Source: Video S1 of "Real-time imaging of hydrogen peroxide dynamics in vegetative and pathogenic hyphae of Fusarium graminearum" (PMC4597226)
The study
The authors express HyPer-2, a genetically encoded hydrogen peroxide (H2O2) sensor, in the cytosol of the plant-pathogenic fungus Fusarium graminearum (wild-type background PH1), and use it to follow H2O2 inside hyphae during stress, growth and infection.

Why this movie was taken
It tests the sensor at the cellular level by confocal microscopy. A germinating conidiospore grown on agar in a flow chamber is filmed while 50 mM H2O2 is supplied; a red arrow marks the addition. Left panel: HyPer-2 fluorescence excited at 488 nm (oxidised form). Middle: excited at 405 nm (reduced form). Both are shown in green. Right: calculated 488/405 ratio in false colour; a higher ratio means a more oxidised sensor. No colour scale is visible in the first and last frames. Detector settings were adjusted so the unstressed ratio is about 1. The printed clock runs from 00:00:00 to 00:47:40, read as h:min:s, about 10 s per frame. No scale bar is visible in those frames.

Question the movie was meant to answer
Does the HyPer-2 signal in each channel and the ratio change after external H2O2 is added, and if so when, where and for how long?

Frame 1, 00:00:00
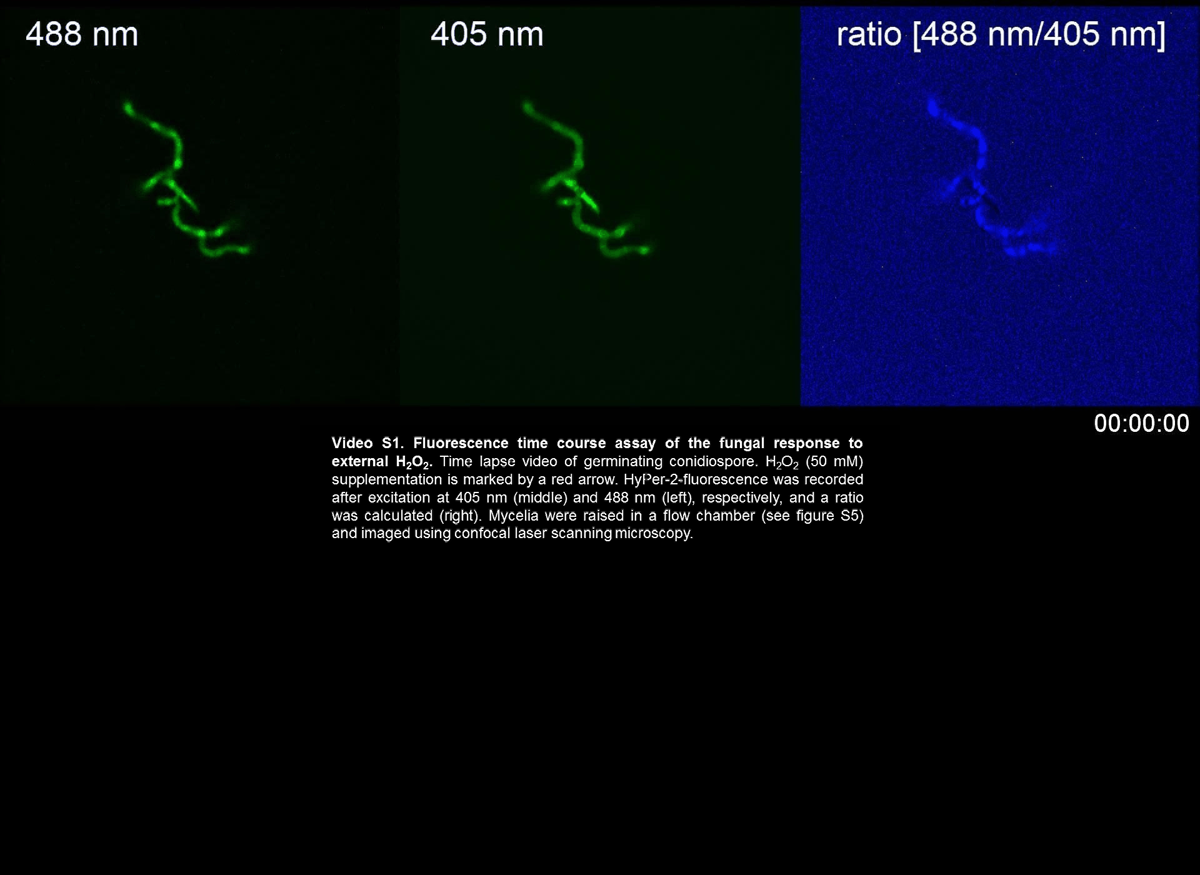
A young *Fusarium graminearum* germling is resting before stress, its cytosol holding H2O2 low. A conidium has sent out several germ tubes, some already curved and branched. Each carries HyPer-2 in its cytosol, a circularly permuted YFP inserted into the H2O2-sensing domain of bacterial OxyR. In other work, H2O2 drives two cysteines of this domain into a disulfide, raising 488 nm excitation at the expense of 405 nm, and cellular thiol-disulfide oxidoreductases reduce it again. The ratio therefore reflects a balance between H2O2 entry or production and catalases, peroxidases and sensor reduction, though cytosolic pH also shifts it.

No arrow is shown yet, so this is the baseline. The hyphae fluoresce in both channels and their ratio sits low, with no strongly oxidised branch. Patchy fluorescence along the tubes probably reflects vacuoles excluding the sensor. The straight, spindle-like segment at the centre is probably the conidium, which in this species has several cells (PMC3769392). Its pointed cell is strong at 405 nm, with about half the tubes' ratio, while the cell at the other end is less extreme; the pointed cell may be more reduced, more acidic, or autofluorescent at 405 nm. The coming 50 mM dose will test how fast external H2O2 overwhelms these defences, and whether they recover.

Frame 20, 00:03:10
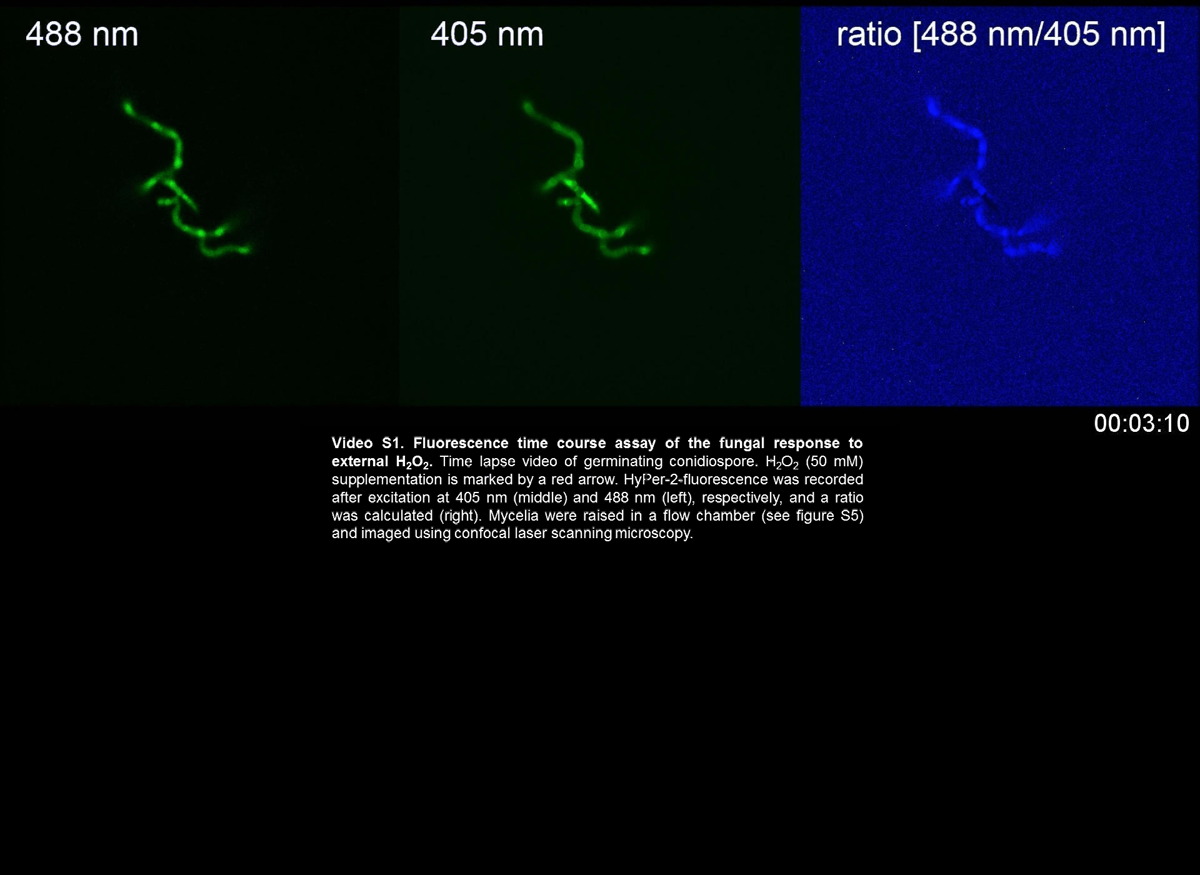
The hyphae are holding their cytosolic redox state nearly steady. Over three minutes, with still no arrow marking H2O2, HyPer-2's 488 nm signal stays level from tips to conidium, without pulses or an oxidised apex. The 405 nm signal slips by about 5%, so the ratio creeps up by some 4% before any oxidant is added. The pointed conidial cell loses 405 nm signal too, so mild bleaching or focus settling explains this better than sensor oxidation, which should have raised the 488 nm signal. Any very small early response to H2O2 must be judged against this drift. Otherwise metabolic H2O2 and thiol-based reduction appear matched, with pH probably stable.

The pointed cell keeps its lower ratio, so this is a lasting local difference. No in-focus tip advances. In another film of this study, an undisturbed hypha extended by about 22 hyphal widths in 29 minutes, so such growth would be visible even in three minutes; these germ tubes are therefore paused or far slower, although blurred ends could be growing out of the focal plane.

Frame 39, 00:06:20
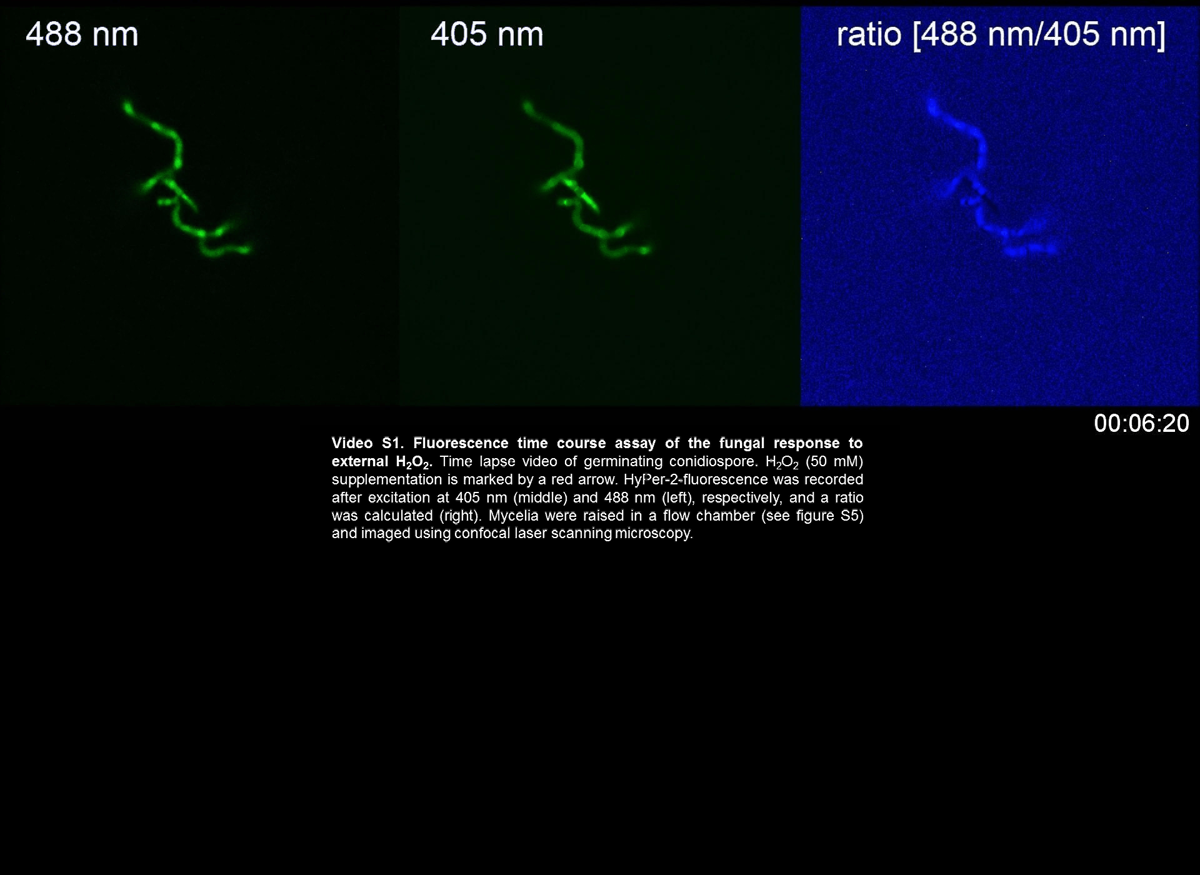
The hyphae have now been challenged with H2O2, marked by the arrow at 00:03:40, but more than two minutes later their cytosol shows at most the first hint of oxidation. The ratio rises by about 6% along the germ tubes, only slightly faster than it drifted before the arrow. The 405 nm signal goes on fading at its earlier pace, so that part is not a response; the newer sign is a 2-3% gain at 488 nm, largest at the tip of the longest tube, the direction expected as HyPer-2 forms its disulfide. The shift is close to the noise, and a slight cytosolic pH rise could mimic it.

In other cells HyPer responds within seconds to a few minutes of H2O2 arriving, so delivery is probably limiting here: the solution must travel through the flow chamber and perhaps diffuse into the agar. Catalases and peroxidases could also be consuming the first H2O2 that enters. The pointed conidial cell keeps its low ratio, and no tip visibly advances or retracts.

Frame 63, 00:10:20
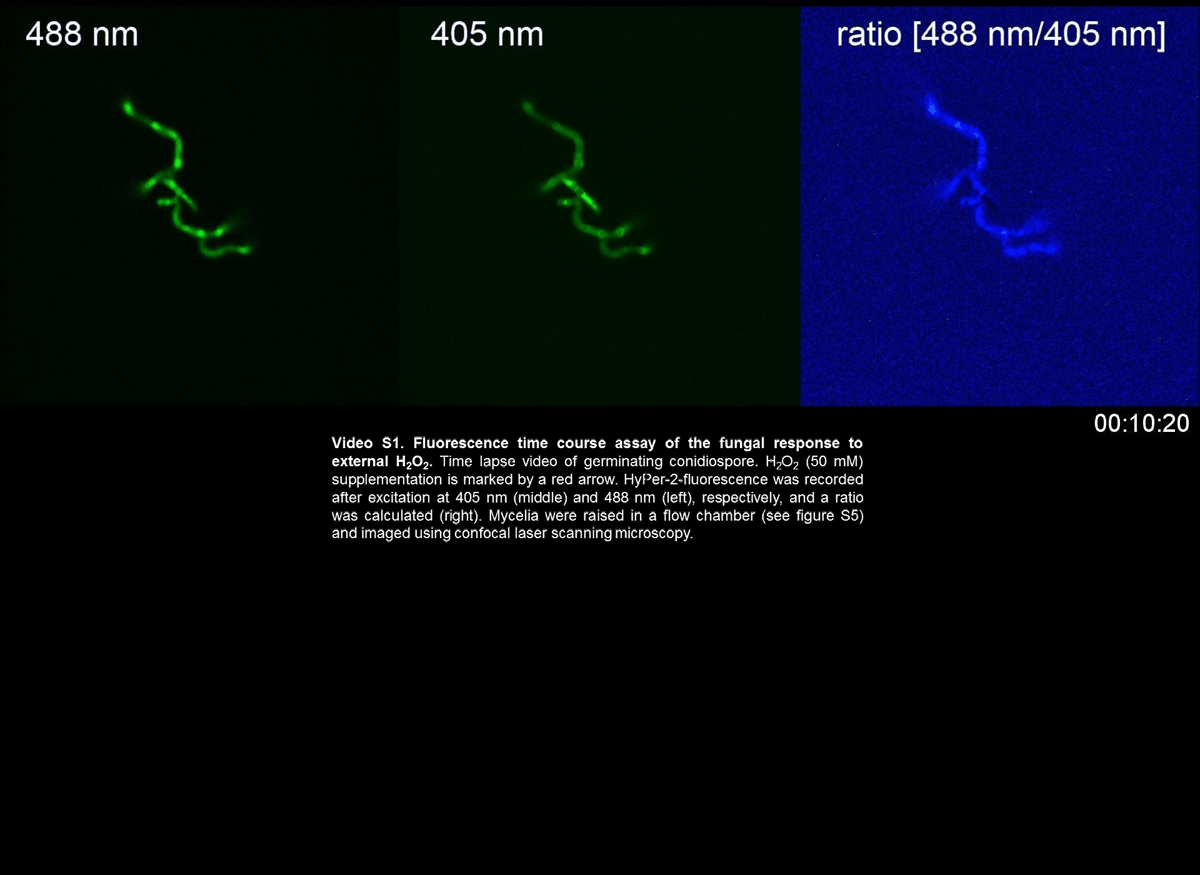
The germ tubes are now oxidising slowly, so the earlier hint was probably the start of a real response. HyPer-2's ratio climbs from about 1.1 to 1.3 times its resting value, most clearly in the longest tube, whose tip reaches 1.4, with small higher-ratio patches there and at a lower branch point by about 00:09:40 to 00:10:20. The 488 nm signal now rises, by roughly a tenth across the tubes and more at that tip, while the 405 nm signal keeps its slow fade. A rise in one channel cannot come from bleaching or sensor loss, though rising cytosolic pH could still produce it.

More than six minutes after the arrow, such a gradual rise fits H2O2 arriving slowly, with catalases, peroxidases and thiol reductants probably still offsetting much of it. The longest tube may lead because it is more exposed or less well defended, but the other tubes are rising too. The patches match spots bright at 488 nm, so they may be sensor-rich cytosol giving a cleaner ratio rather than local H2O2 hotspots. The pointed conidial cell stays low in ratio and strong at 405 nm, and no tip visibly advances.

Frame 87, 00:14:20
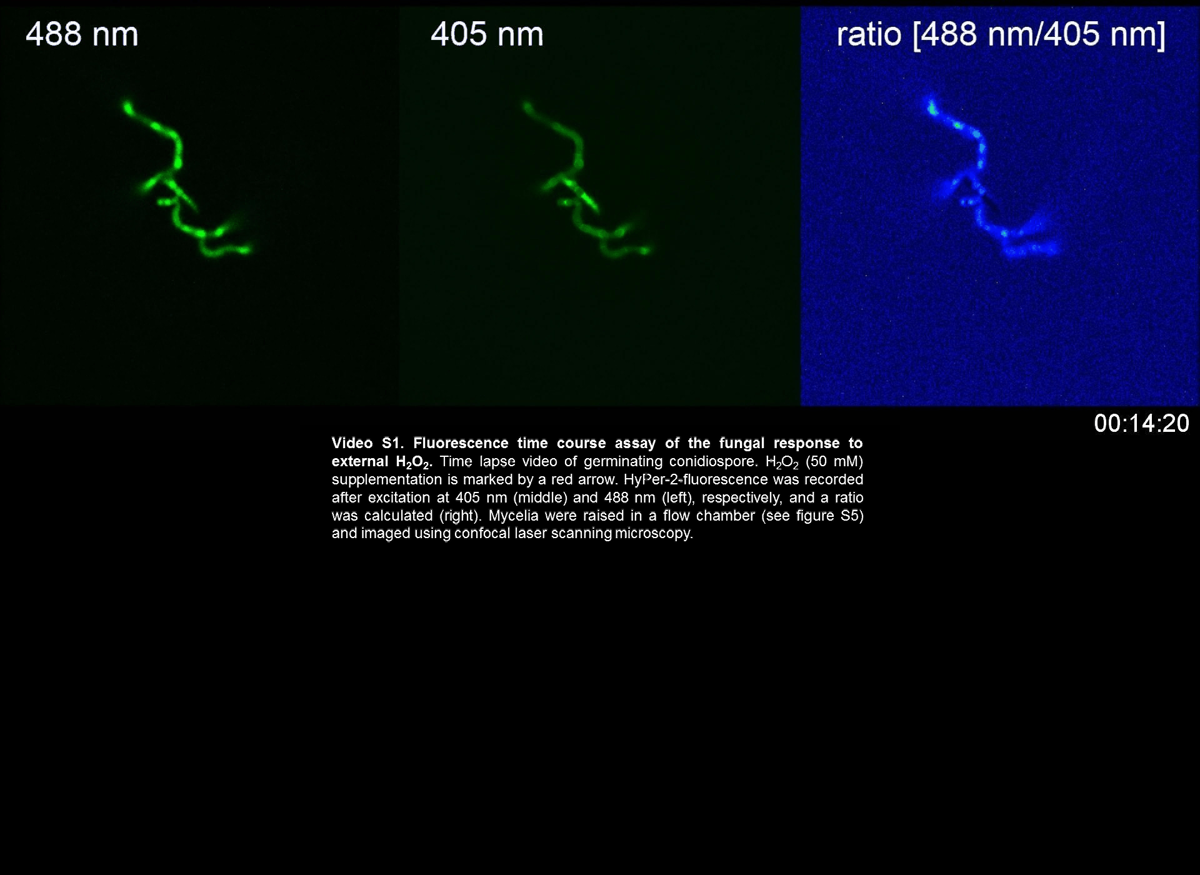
The hyphae are now clearly losing ground to the oxidant: H2O2 entry probably exceeds what their peroxidases, catalases and thiol reductants can clear, so oxidised HyPer-2 accumulates. Its ratio climbs from about 1.3 to 1.7 times the resting value without a dip or plateau, twice as fast as in the previous interval and steepest after about 00:12:20. Most of this comes from the 488 nm signal, which brightens by about a quarter in these four minutes, while the 405 nm signal falls by some 7%. Opposite changes in the two channels are what sensor conversion predicts, although alkalinisation is not excluded.

The longest tube still leads, with its free end highest, and the other tubes follow within a minute or two. The high-ratio patches intensify in place rather than travelling, so no oxidation wave is evident. They still match places bright at 488 nm, probably sensor-rich cytosol between vacuoles, or perhaps nuclei if HyPer-2 enters them; in dimmer stretches, background could mask a similar rise. The conidium is not uniform: its pointed cell is unchanged, but the cell at the other end has risen to about 1.4 times its resting ratio. No recovery or tip advance is visible.

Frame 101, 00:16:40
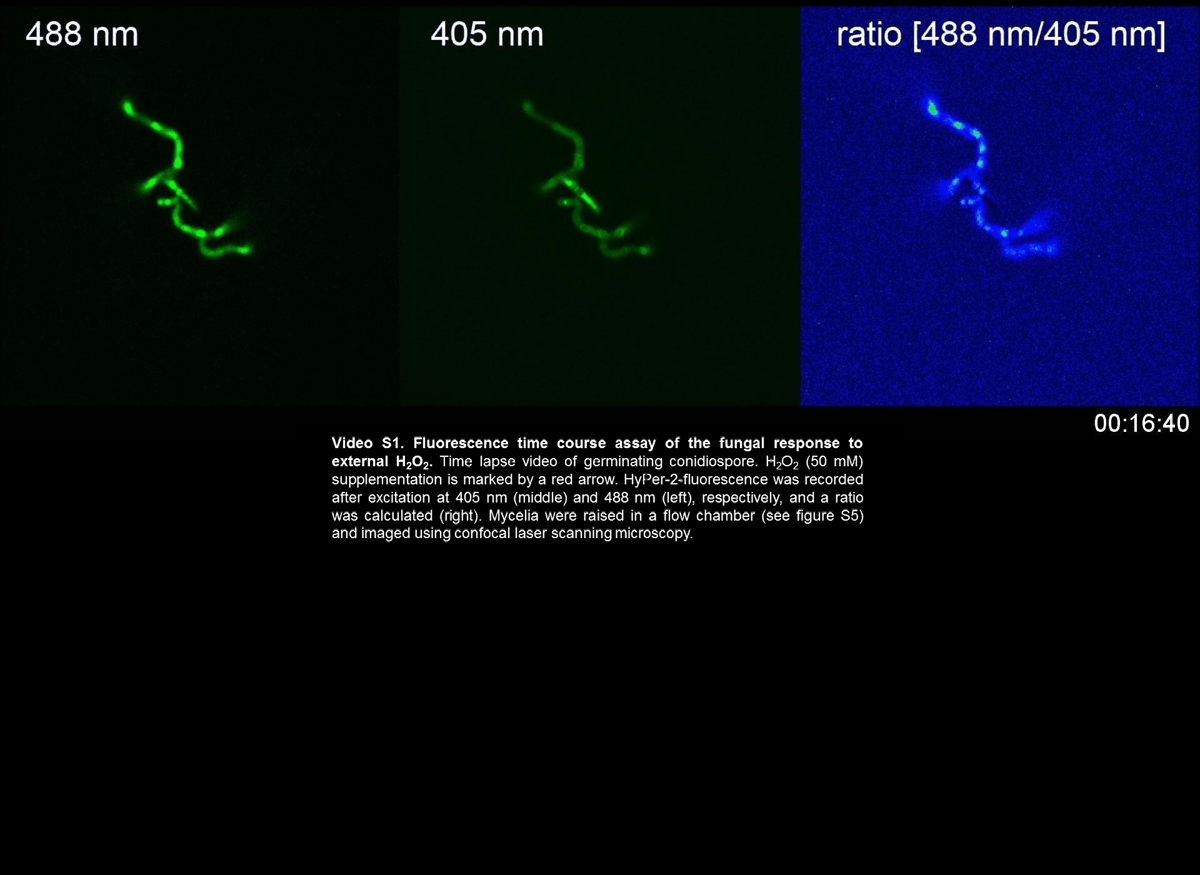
The hyphae are in the fastest phase of oxidation so far, so 13 minutes after the arrow their defences have not caught up. HyPer-2's ratio rises by more than a tenth of its resting value per minute and reaches nearly twice that value, highest at the free end of the longest tube. The side branches near the conidium and the lower tubes follow with a lag of only about one to two minutes. Because separate branches climb together, a shared, increasing H2O2 supply is more likely than a signal spreading from one tip. The continuing rise also shows that the sensor is not yet saturated.

The 488 nm signal is now about 1.55 times its resting level, and the brightest spots are close to the display limit, so the true rise may be larger; the 405 nm signal has lost about a fifth. This is strong support for conversion rather than bleaching. In *F. graminearum*, H2O2 stress induces catalase genes, and this needs the Yap1-type regulator Fgap1 (PMC3861502); if that has begun here, it has not yet lowered the ratio. The pointed conidial cell remains the exception, and no tip visibly advances.

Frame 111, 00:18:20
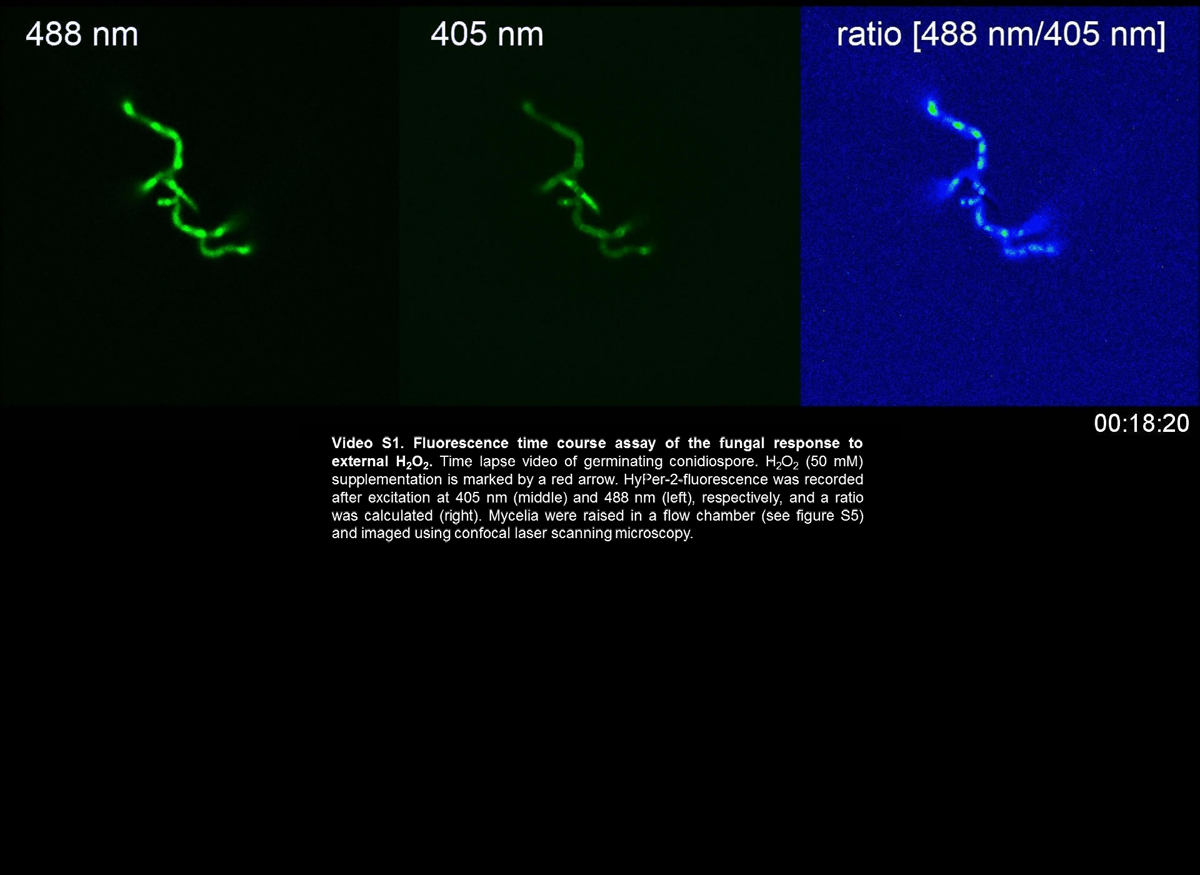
The hyphae keep oxidising almost as fast as before, and the lagging branches are catching up with the leaders. Over these 100 seconds HyPer-2's ratio rises from about 1.95 to 2.1 times its resting value. The lowest tube, until now weak and diffuse, shows distinct raised patches along its length, and its relative increase now nearly equals that at the tip of the longest tube. The free end of the longest tube and the lower branch point still show the highest displayed ratios.

This delayed but similar rise suggests that all the germ tubes face the same oxidant load and differ mainly by a minute or two in exposure, H2O2 permeability or scavenging capacity. The lower displayed ratio of the lowest tube is largely a starting difference, and probably partly optical, since blurred tubes give a ratio diluted by background. The 488 nm signal brightens further, to about 1.65 times its resting level, while the 405 nm signal dims slightly, so net sensor oxidation continues, with no sign yet of recovery. The pointed conidial cell stays low, and no tip visibly advances.

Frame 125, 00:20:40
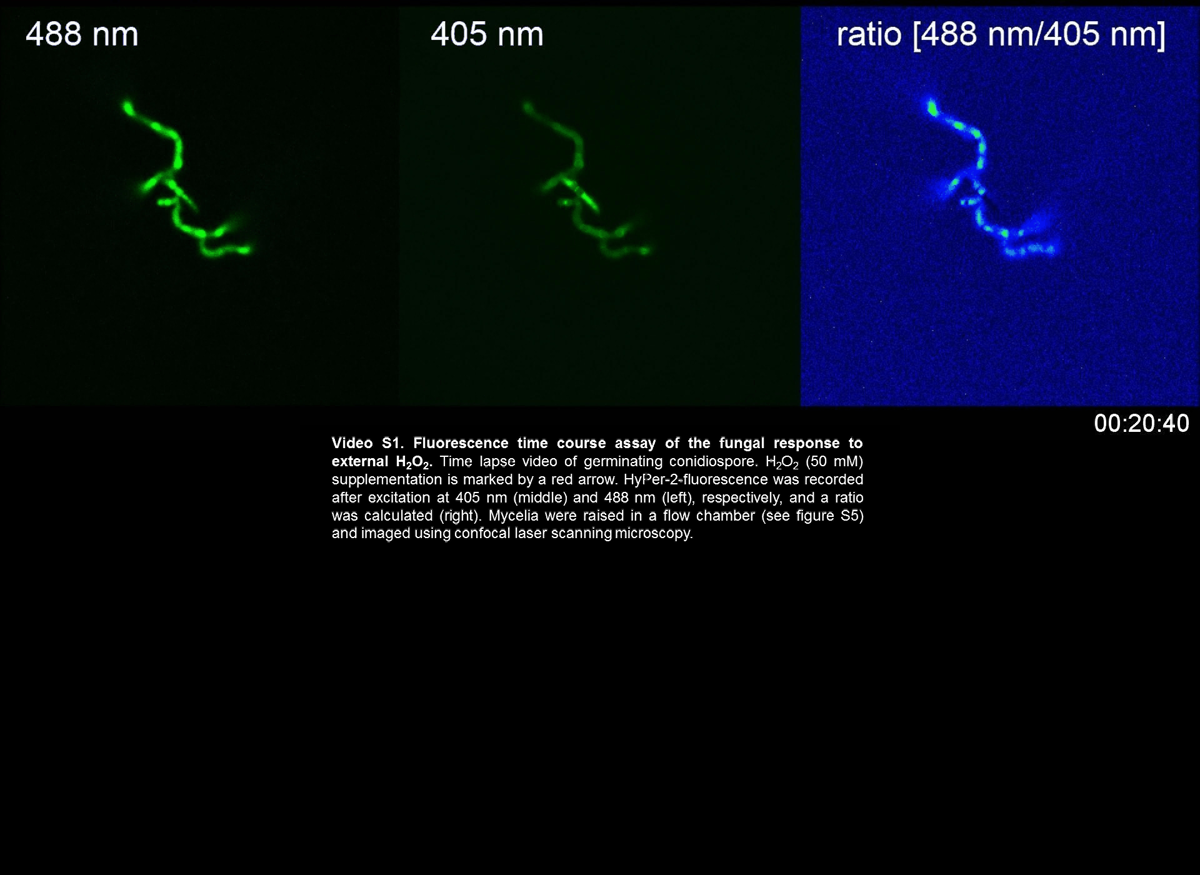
The hyphae are still oxidising, but at about half the earlier pace, so sensor oxidation and re-reduction are approaching balance about 17 minutes after the arrow. HyPer-2's ratio gains some 7% over these 140 seconds, reaching nearly 2.3 times its resting value, and the gain is shared by the longest and the lowest tubes. The 488 nm signal climbs only a little further, to 1.7 times its resting level, while the 405 nm signal continues to dim, so net conversion continues and no decline marks recovery.

Such slowing could mean that H2O2 supply has levelled off, that peroxidases and catalases now nearly match its entry, or that the sensor is nearing full oxidation. The ratio alone cannot separate these, because a saturated sensor would hide further H2O2 accumulation. The lowest tube has now made up most of its lag, which fits one shared oxidant supply. The pointed conidial cell stays low in ratio, and no tip visibly advances.

